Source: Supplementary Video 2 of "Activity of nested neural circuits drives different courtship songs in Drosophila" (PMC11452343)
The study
Male flies court by vibrating their wings to make two song types, pulse (trains of discrete pulses) and sine (a continuous hum). The authors record calcium by two-photon microscopy in the ventral nerve cord (VNC) of tethered males, glued by the legs so the wings can move.

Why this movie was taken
It is one example trial for TN1A-2, a class of VNC neurons previously implicated in sine song. TN1A-2 neurons express the calcium sensor jGCaMP7f; a separate "song driver" line expresses the red-light-gated channel CsChrimson, stimulated with constant light for 10 s to prompt singing. Top left: fly from below (image left is the fly's right). Bottom left: microphone signal for the right wing. Top right: ΔF/F in TN1A-2 neurites, shown in red, averaged across z-planes (image left is VNC left). Bottom right: VNC schematic, white box apparently the imaged region. Red boxes mark stimulation. Imaging was 10 planes, 4 µm apart, 7.1 volumes per s. The printed clock runs from -2.00 to 12.96 s; no scale bar.

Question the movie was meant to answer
Does calcium in TN1A-2 neurites change during the trial, and how does it relate in time to stimulation, wing movement and sound?

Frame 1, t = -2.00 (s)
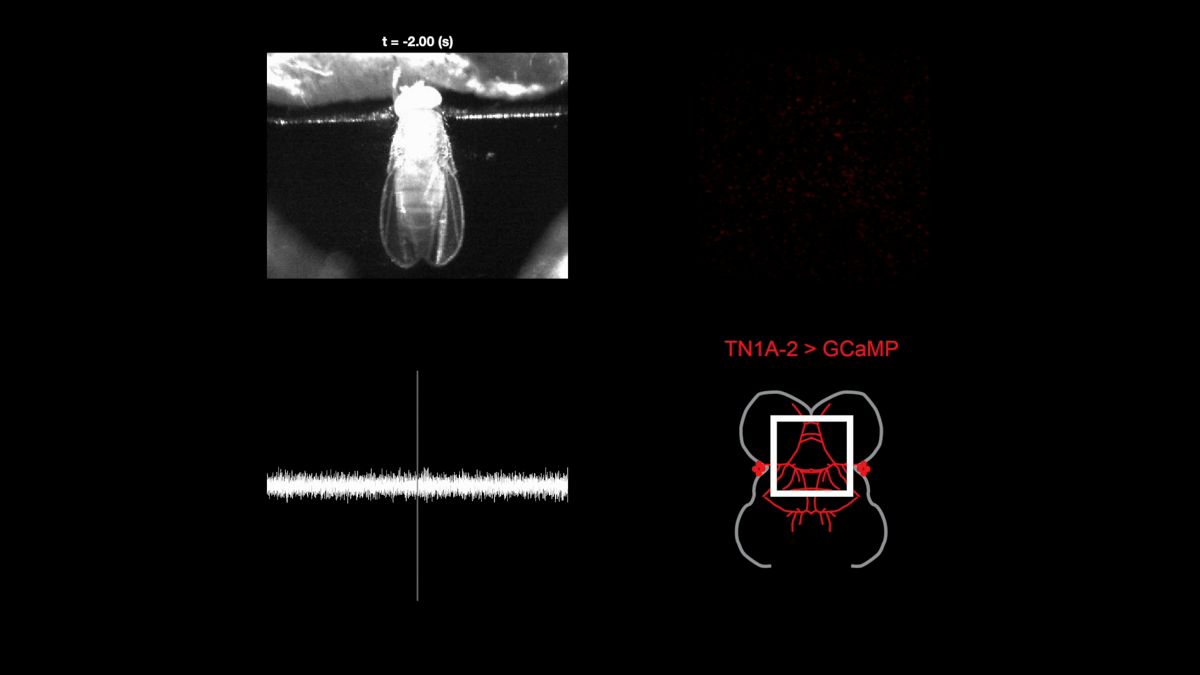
The song circuit of this male is at rest, two seconds before the song driver neurons are activated. A courting male sings by extending and vibrating a wing; power muscles deform the thorax to drive the beat, while small steering muscles at the wing hinge shape it into pulse or sine. Motor neurons for these muscles lie in the VNC, where interneurons such as TN1A-2 help pattern their output. In the schematic, TN1A-2 cell bodies sit laterally and send neurites across the midline, so the imaged box samples arbors on both sides. Earlier work implicates TN1A-2 in sine song.

Red light will open CsChrimson and depolarize the song driver neurons, not TN1A-2 by design. Any jGCaMP7f rise in TN1A-2 should therefore report calcium entry recruited through the circuit, although wing feedback could also contribute, and the sensor is too slow to resolve single wingbeats.

For now both wings lie folded over the abdomen, and the microphone picks up only a steady noise band, with no pulse trains or hum. TN1A-2 neurites show only scattered specks that trace no arbor, so their calcium is near baseline. Because this is ΔF/F, that means no detectable change, not proof that the neurons are silent.

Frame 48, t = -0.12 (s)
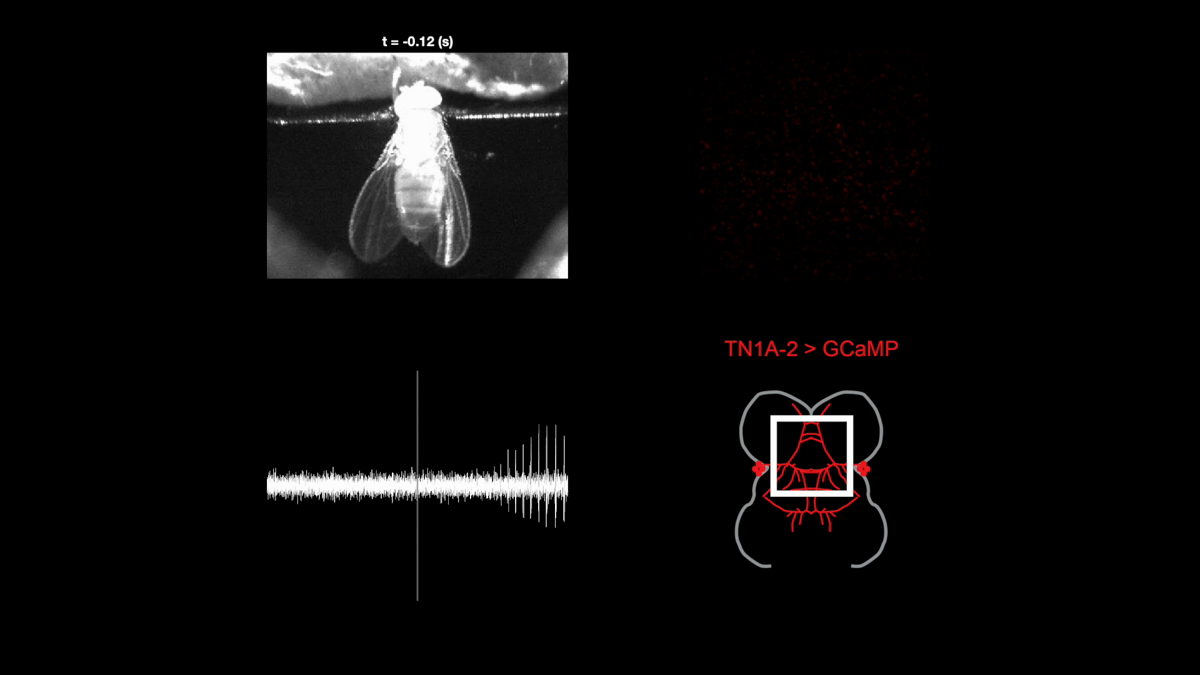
The male has opened his wings but is not yet singing. Both wings stay folded through -0.28 s and are already spread by -0.24 s, the right one further, which suggests that wing-posture motor neurons have become active. Setting the wing's position and vibrating it are partly separate motor tasks, and the sound at the cursor is still only noise.

No stimulation marker has appeared, and the wings opened about a quarter of a second before time zero, so this movement is probably spontaneous. Only an offset between the video and the light clock of at least that size could make it a response to the light.

The sound trace scrolls leftward, so the growing spikes to the right of the cursor are still to come: discrete pulses, probably starting about 0.4 s from now and roughly 40 ms apart, close to the usual *D. melanogaster* pulse-song interval.

TN1A-2 neurites still show only scattered specks. Opening the wings therefore came without a detectable TN1A-2 calcium rise so far, though sensor delay could hide a very recent one.

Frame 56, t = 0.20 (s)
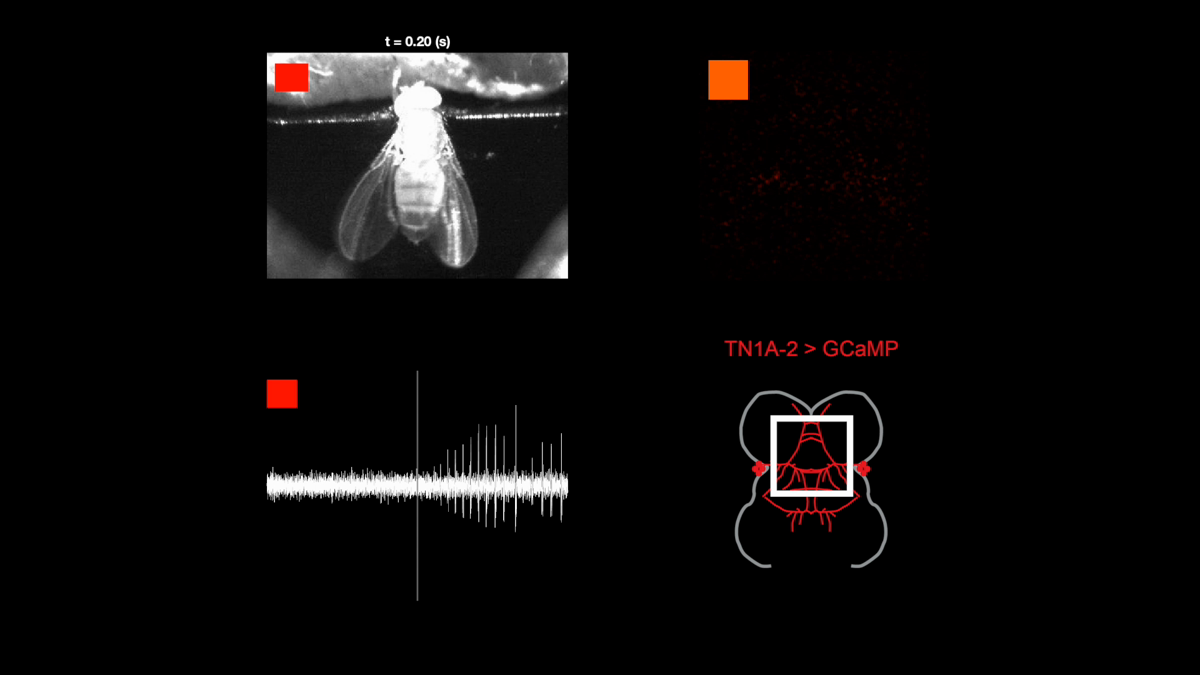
The song driver neurons are now being activated: the stimulation marker appears just after time zero, so CsChrimson should be depolarizing them. The male holds his partly open posture until at least 0.16 s, then spreads both wings further by 0.20 s. That delay, well under a quarter of a second, fits a driver command reaching wing-posture motor neurons through VNC circuits, although the earlier opening before the marker means that spontaneous movement can't be ruled out.

The male is still in the preparatory phase, because sound at the cursor has not risen above noise. The first weak pulses will reach it in roughly 0.1 s, so posture again leads sound.

TN1A-2 neurites may be starting to respond: some specks now gather faintly on both sides of the midline, roughly where the lateral arbors lie. This appears in only one imaging volume and barely exceeds the background, so it could be noise. A real rise would precede audible song and could not be feedback from pulse production, though feedback from wing spreading would remain possible.

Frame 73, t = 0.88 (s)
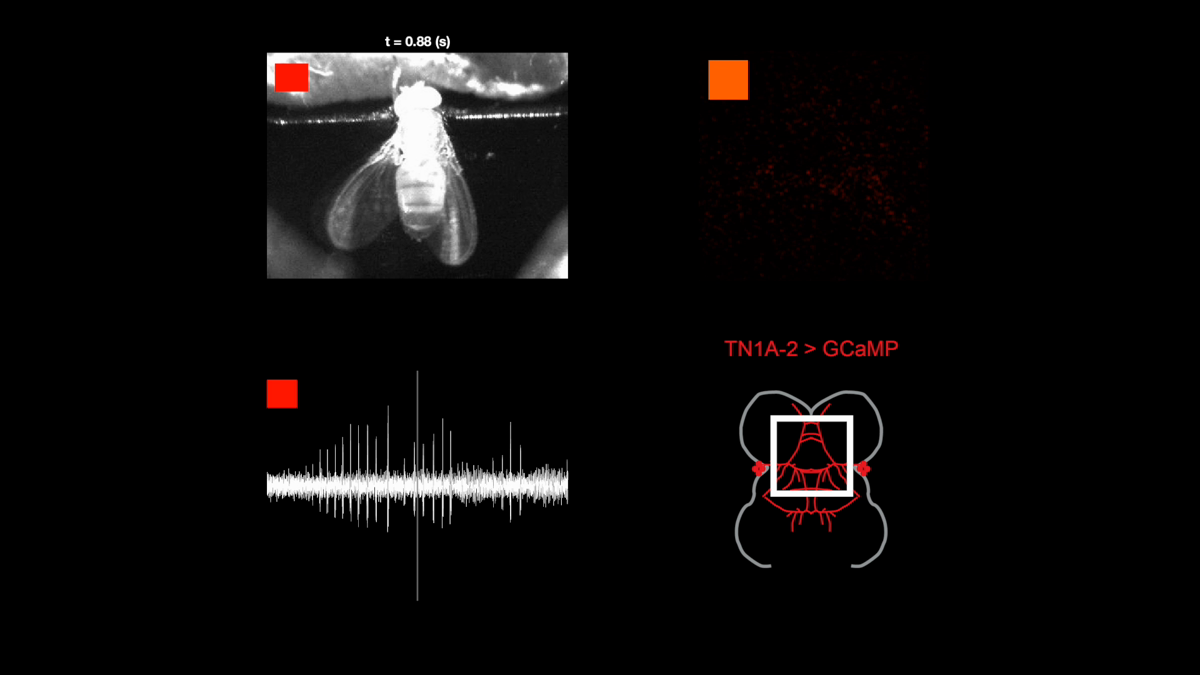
The male is now singing pulse song. Weak pulses begin about 0.3 s after light onset and grow louder over the first train, which lasts until about 0.7 s at roughly 40 ms spacing. After a brief gap, a second train is underway at the cursor. The rising loudness probably reflects stronger thoracic or steering-muscle drive, though a change in the right wing's position relative to the microphone could contribute. By 0.88 s that wing has extended further and its outline is softened, as vibration would cause, while the left stays closer to the body.

TN1A-2 neurites remain nearly at baseline through most of the first train. The faint gathering at 0.20 s vanished by 0.32 s, so it was probably noise. From 0.64 s, weak signal recurs, mainly in an oblique band on the right of the VNC, perhaps an early calcium rise. Pulse song therefore starts without strong TN1A-2 recruitment. The thickened sound band still to come may be sine, a better test of these neurons.

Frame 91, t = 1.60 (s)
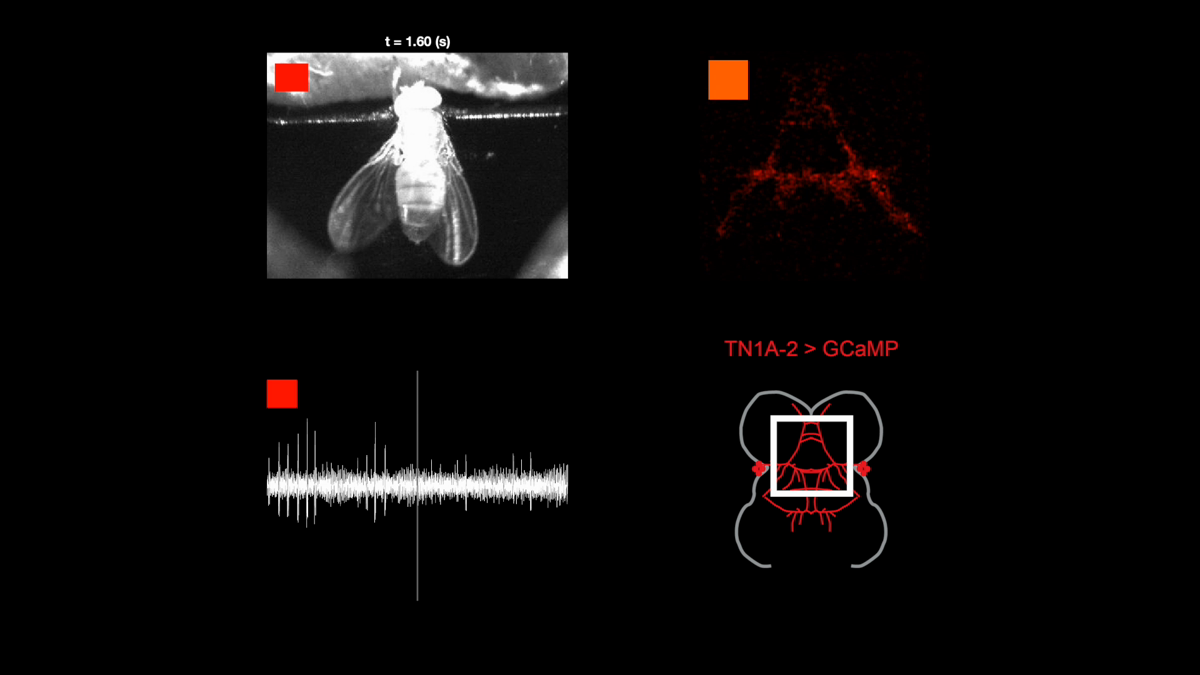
TN1A-2 neurons are now clearly recruited as the male's song shifts from pulses toward what is probably sine. The second pulse train ends near 1.06 s, and the sound then thickens into a continuous, low-amplitude band until about 1.28 s. A short group of pulses interrupts it, and it resumes from about 1.45 s. Its waveform can't be resolved here, so hum remains an inference.

Calcium gathers weakly on both sides by 1.00 s, while pulses continue, supporting the earlier hint of a rise. By 1.24 s it traces the arbor, and by 1.60 s the midline-crossing band and oblique lateral branches are brightest. The VNC right leads, on the side of the more extended wing, but uneven expression or sampling could explain this.

Calcium stays elevated through the brief pulses, perhaps from slow sensor decay or continued firing. The steep rise fits sine-related recruitment, but a gradual build-up under constant driver activation, or wing feedback, could also contribute. Wing posture barely changes, so posture alone is a poor explanation.

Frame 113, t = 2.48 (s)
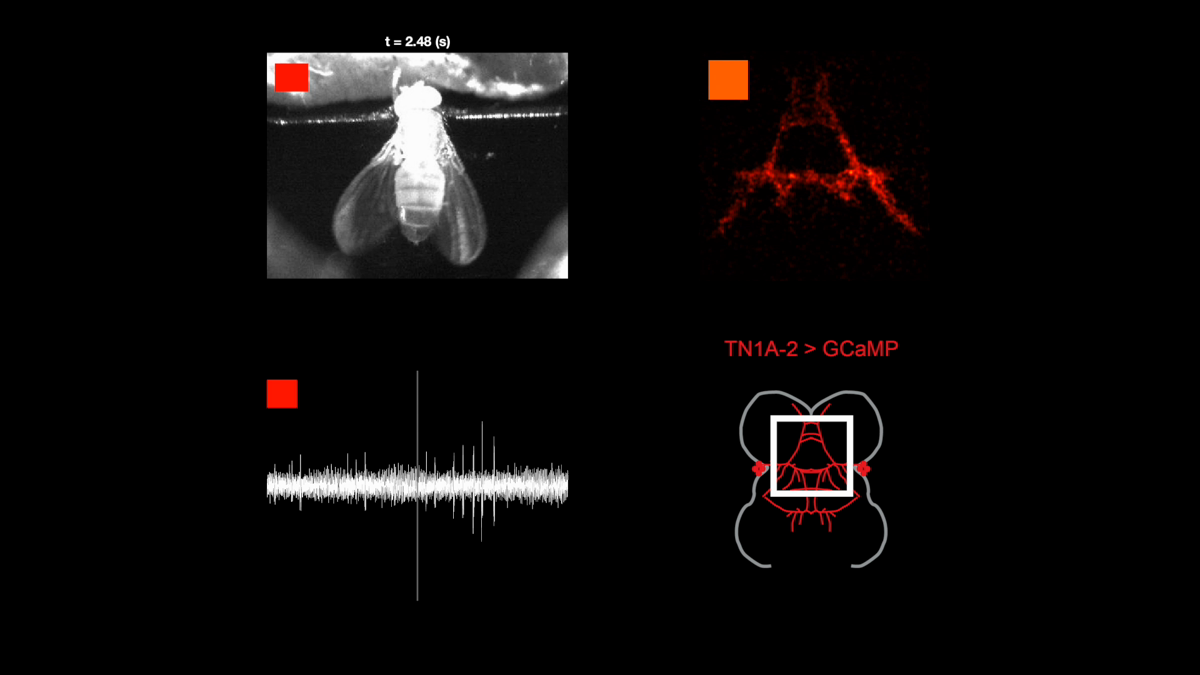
TN1A-2 activity builds further as the male holds what is probably sine song for about a second. From roughly 1.5 s the sound stays mostly a thickened, low-amplitude band, broken only by isolated spikes near 1.86, 2.11 and 2.20 s.

TN1A-2 calcium roughly levels off until 1.88 s, then climbs. By 2.48 s the signal fills the paired anterior neurites and their crossing fibres as well as the lateral arbors, matching the schematic. Both sides are engaged, with the VNC right still brighter. The newly visible branches probably reflect stronger firing lifting weak signal above noise, rather than calcium spreading slowly along neurites.

Both wings now seem to vibrate: doubled outlines at 2.20 s and softened edges at 2.48 s appear on each, so wing feedback remains possible.

The sustained hum strengthens the sine link, but constant light also permits gradual build-up. The next pulse train, about 2.5–2.9 s, will test this. Its spacing, like the second train's, is nearer 50 ms than the 40 ms I gave.

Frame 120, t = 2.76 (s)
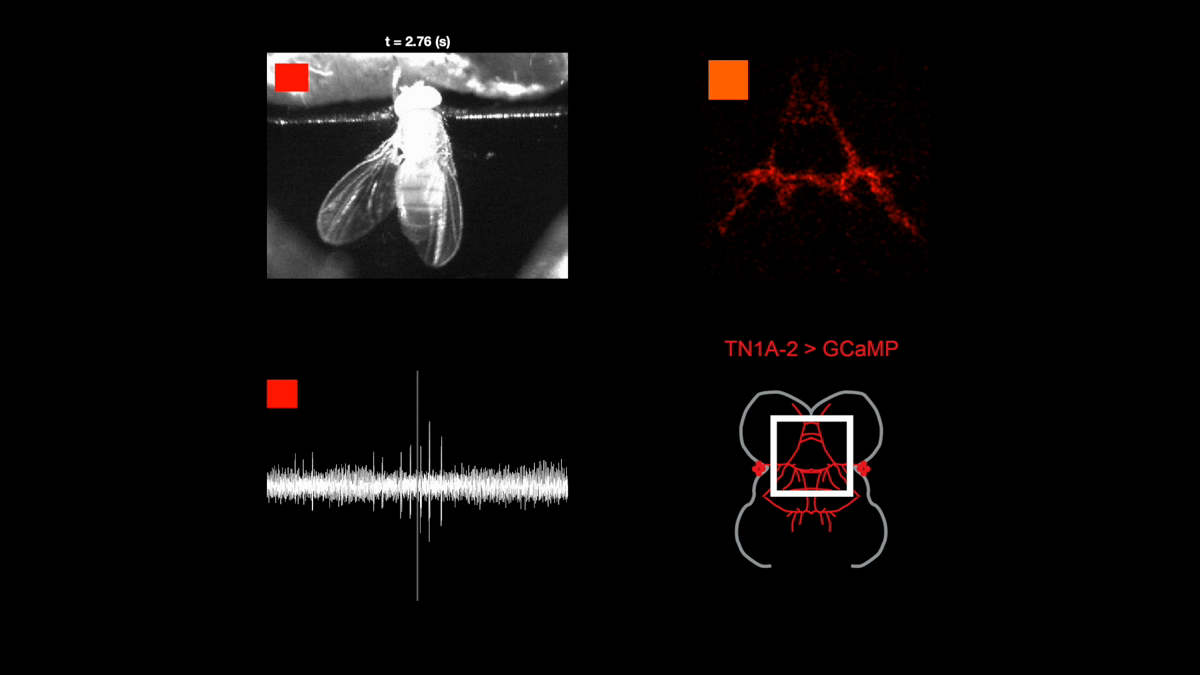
The male switches from probable sine back to pulse song, and TN1A-2 activity appears to ease while the driver light stays on. The train opens near 2.52 s, and by 2.76 s about four pulses have passed, growing louder at roughly 50 ms spacing, with a gap near 2.62 s.

TN1A-2 calcium fades modestly, first in the anterior neurites by about 2.64 s, then in the VNC-right lateral arbor, while the crossing band persists. A partial, gradual fall would fit reduced firing blurred by slow calcium and sensor decay. It counts against simple build-up under constant light, but it is small and spans only about two imaging volumes, so adaptation or noise remains possible.

Wing control changes too: the left wing draws toward the body and the right extends further by 2.76 s. Both outlines are sharp there, between pulses, whereas they were softened during the hum, consistent with intermittent rather than continuous beating. With posture and vibration changing alongside song type, altered wing feedback could also contribute to the calcium fall.

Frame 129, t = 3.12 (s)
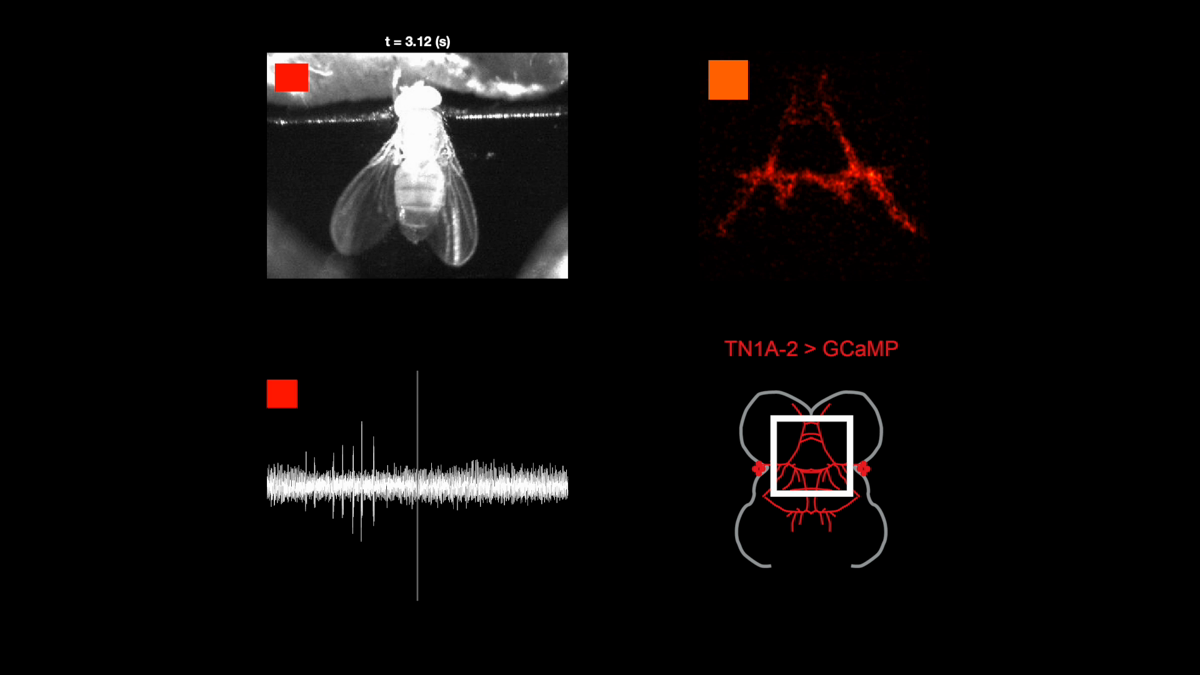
TN1A-2 activity stays low through the end of the pulse train, then rebounds as the male leaves pulse song, still under constant driver light. The last two pulses pass at about 2.82 and 2.89 s, the first of them the loudest. TN1A-2 calcium sits almost flat, about a fifth below its earlier level, until 2.96 s, then jumps by about a quarter at 3.00 s across the crossing band and lateral arbors, with the VNC right still brightest. A fall and recovery timed to song type weaken simple build-up or steady adaptation and support coupling to sine, although they span only a few imaging volumes.

The wing program changes too: the right wing draws inward and the left moves outward, giving a more even spread by 3.12 s. The right wing's softened outline suggests continuous vibration.

The sound has already thickened again from about 2.95-3.05 s, so probable sine and TN1A-2 recovery begin within about one imaging volume of each other, and the movie cannot order them. In other work, pulse-driving and sine-driving VNC neurons inhibit each other and the inhibited side rebounds (PMC10600009). Release from inhibition when pulses stop would give this sequence, though feedback from the changing wings remains possible.

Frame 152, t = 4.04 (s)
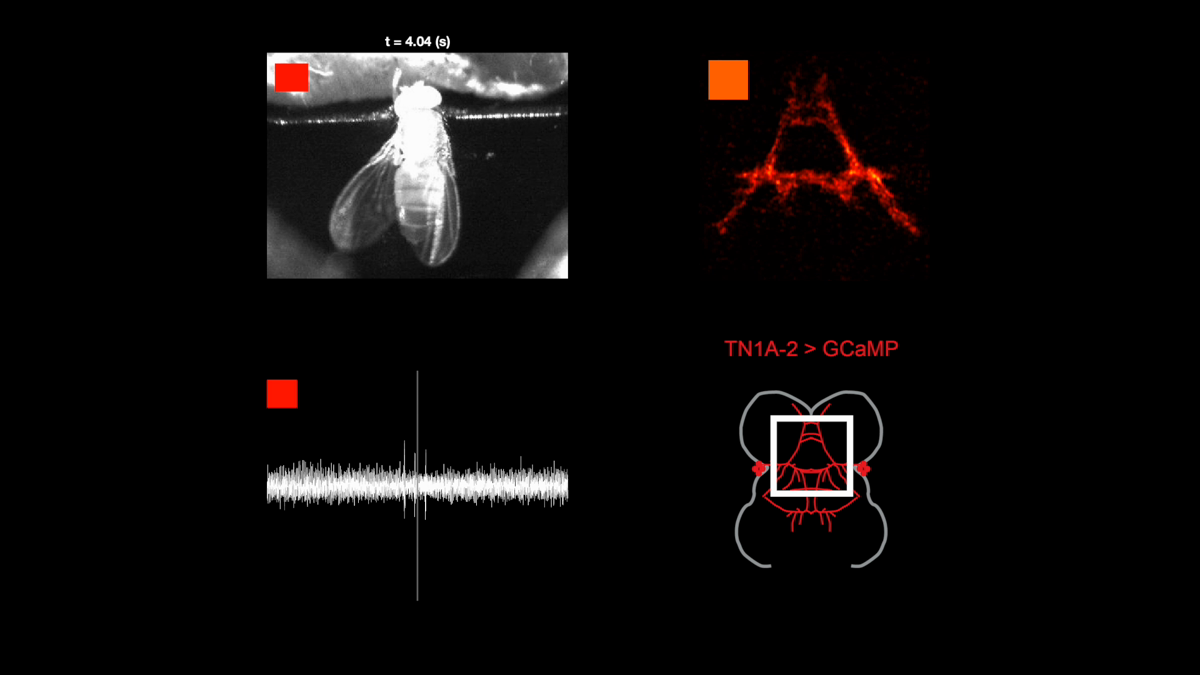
TN1A-2 activity climbs by about a third while the male sings about 0.9 s of probable sine, passing its level in the earlier hum, and he has only just switched to pulses. The continuous, low-amplitude sound is thickest near 3.4 s. Over the same stretch, TN1A-2 calcium rises along the lateral arbors and crossing band, and the anterior neurites and their crossing fibres become clearer. Wing spread barely changes until at least 3.88 s, so altered posture doesn't explain this strengthening, though feedback from vibration still could.

Three pulses then arrive at about 3.97, 4.02 and 4.08 s, the last just ahead of the cursor. By 4.04 s the left wing has swung in over the abdomen while the right stays extended. This repeats the shift seen during the previous pulse train, suggesting that the circuit switches wing posture together with song type.

TN1A-2 calcium hasn't clearly fallen yet. Pulses began only about 0.07 s ago, half an imaging volume, so a drop in firing would probably still be hidden by slow decay.

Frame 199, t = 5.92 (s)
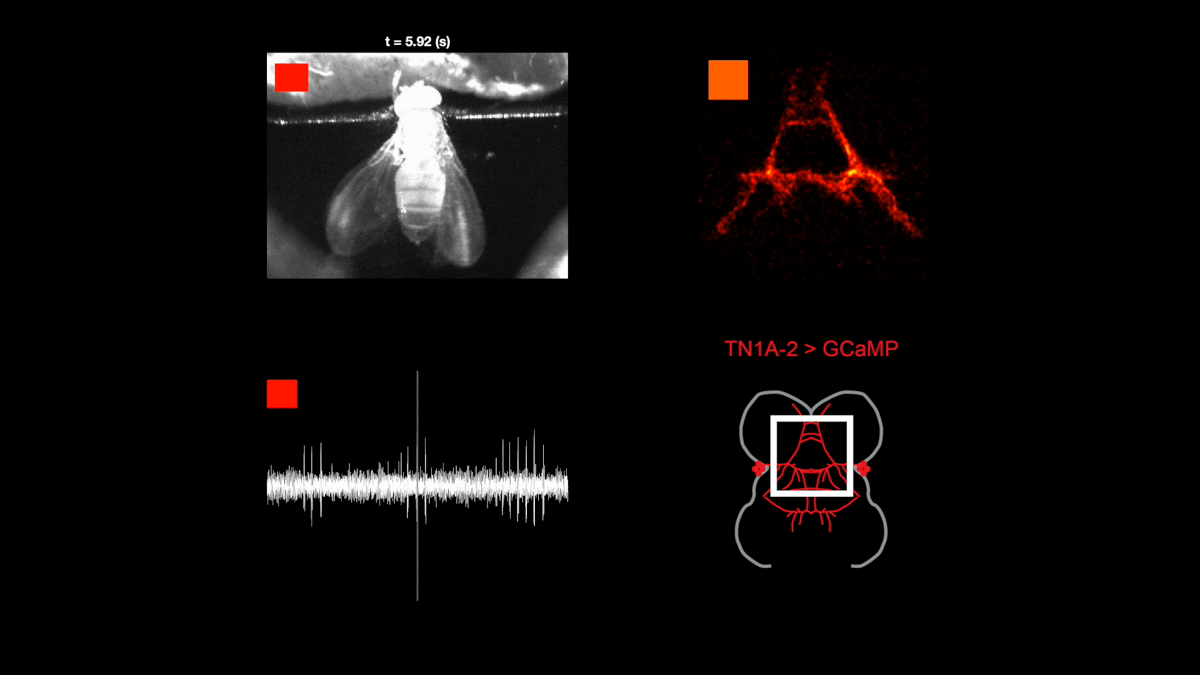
TN1A-2 activity climbs to a plateau while the male inserts brief pulse groups into probable sine song. The group at the previous note ended near 4.08 s after three pulses, and TN1A-2 calcium reaches a small low of about 10% just after it. Over the next 0.8 s of hum it rises by about a quarter, in the lateral arbors, crossing band and anterior neurites. Two more triplets follow at about 4.93-5.02 and 5.31-5.40 s, and a four-pulse group is now underway. Between them the sound stays thicker than the pre-stimulus noise, so weak hum probably continues.

The triplet ending at 5.40 s is again met by a brief dip of about 12% lasting one volume, while the one at 5.0 s produces almost none. Each group lasts only about 0.1 s, less than one imaging volume, so slow calcium and sensor decay would shrink any pause in firing. The plateau shows no strong adaptation to constant light.

Between pulse groups, doubled veins on the left wing suggest small-amplitude vibration. Now, mid-pulse, both wings are broadly blurred and the left is thrown outward, whereas one frame earlier, between pulses, it was sharp and drawn inward. The inward position therefore belongs to the gaps between strokes.

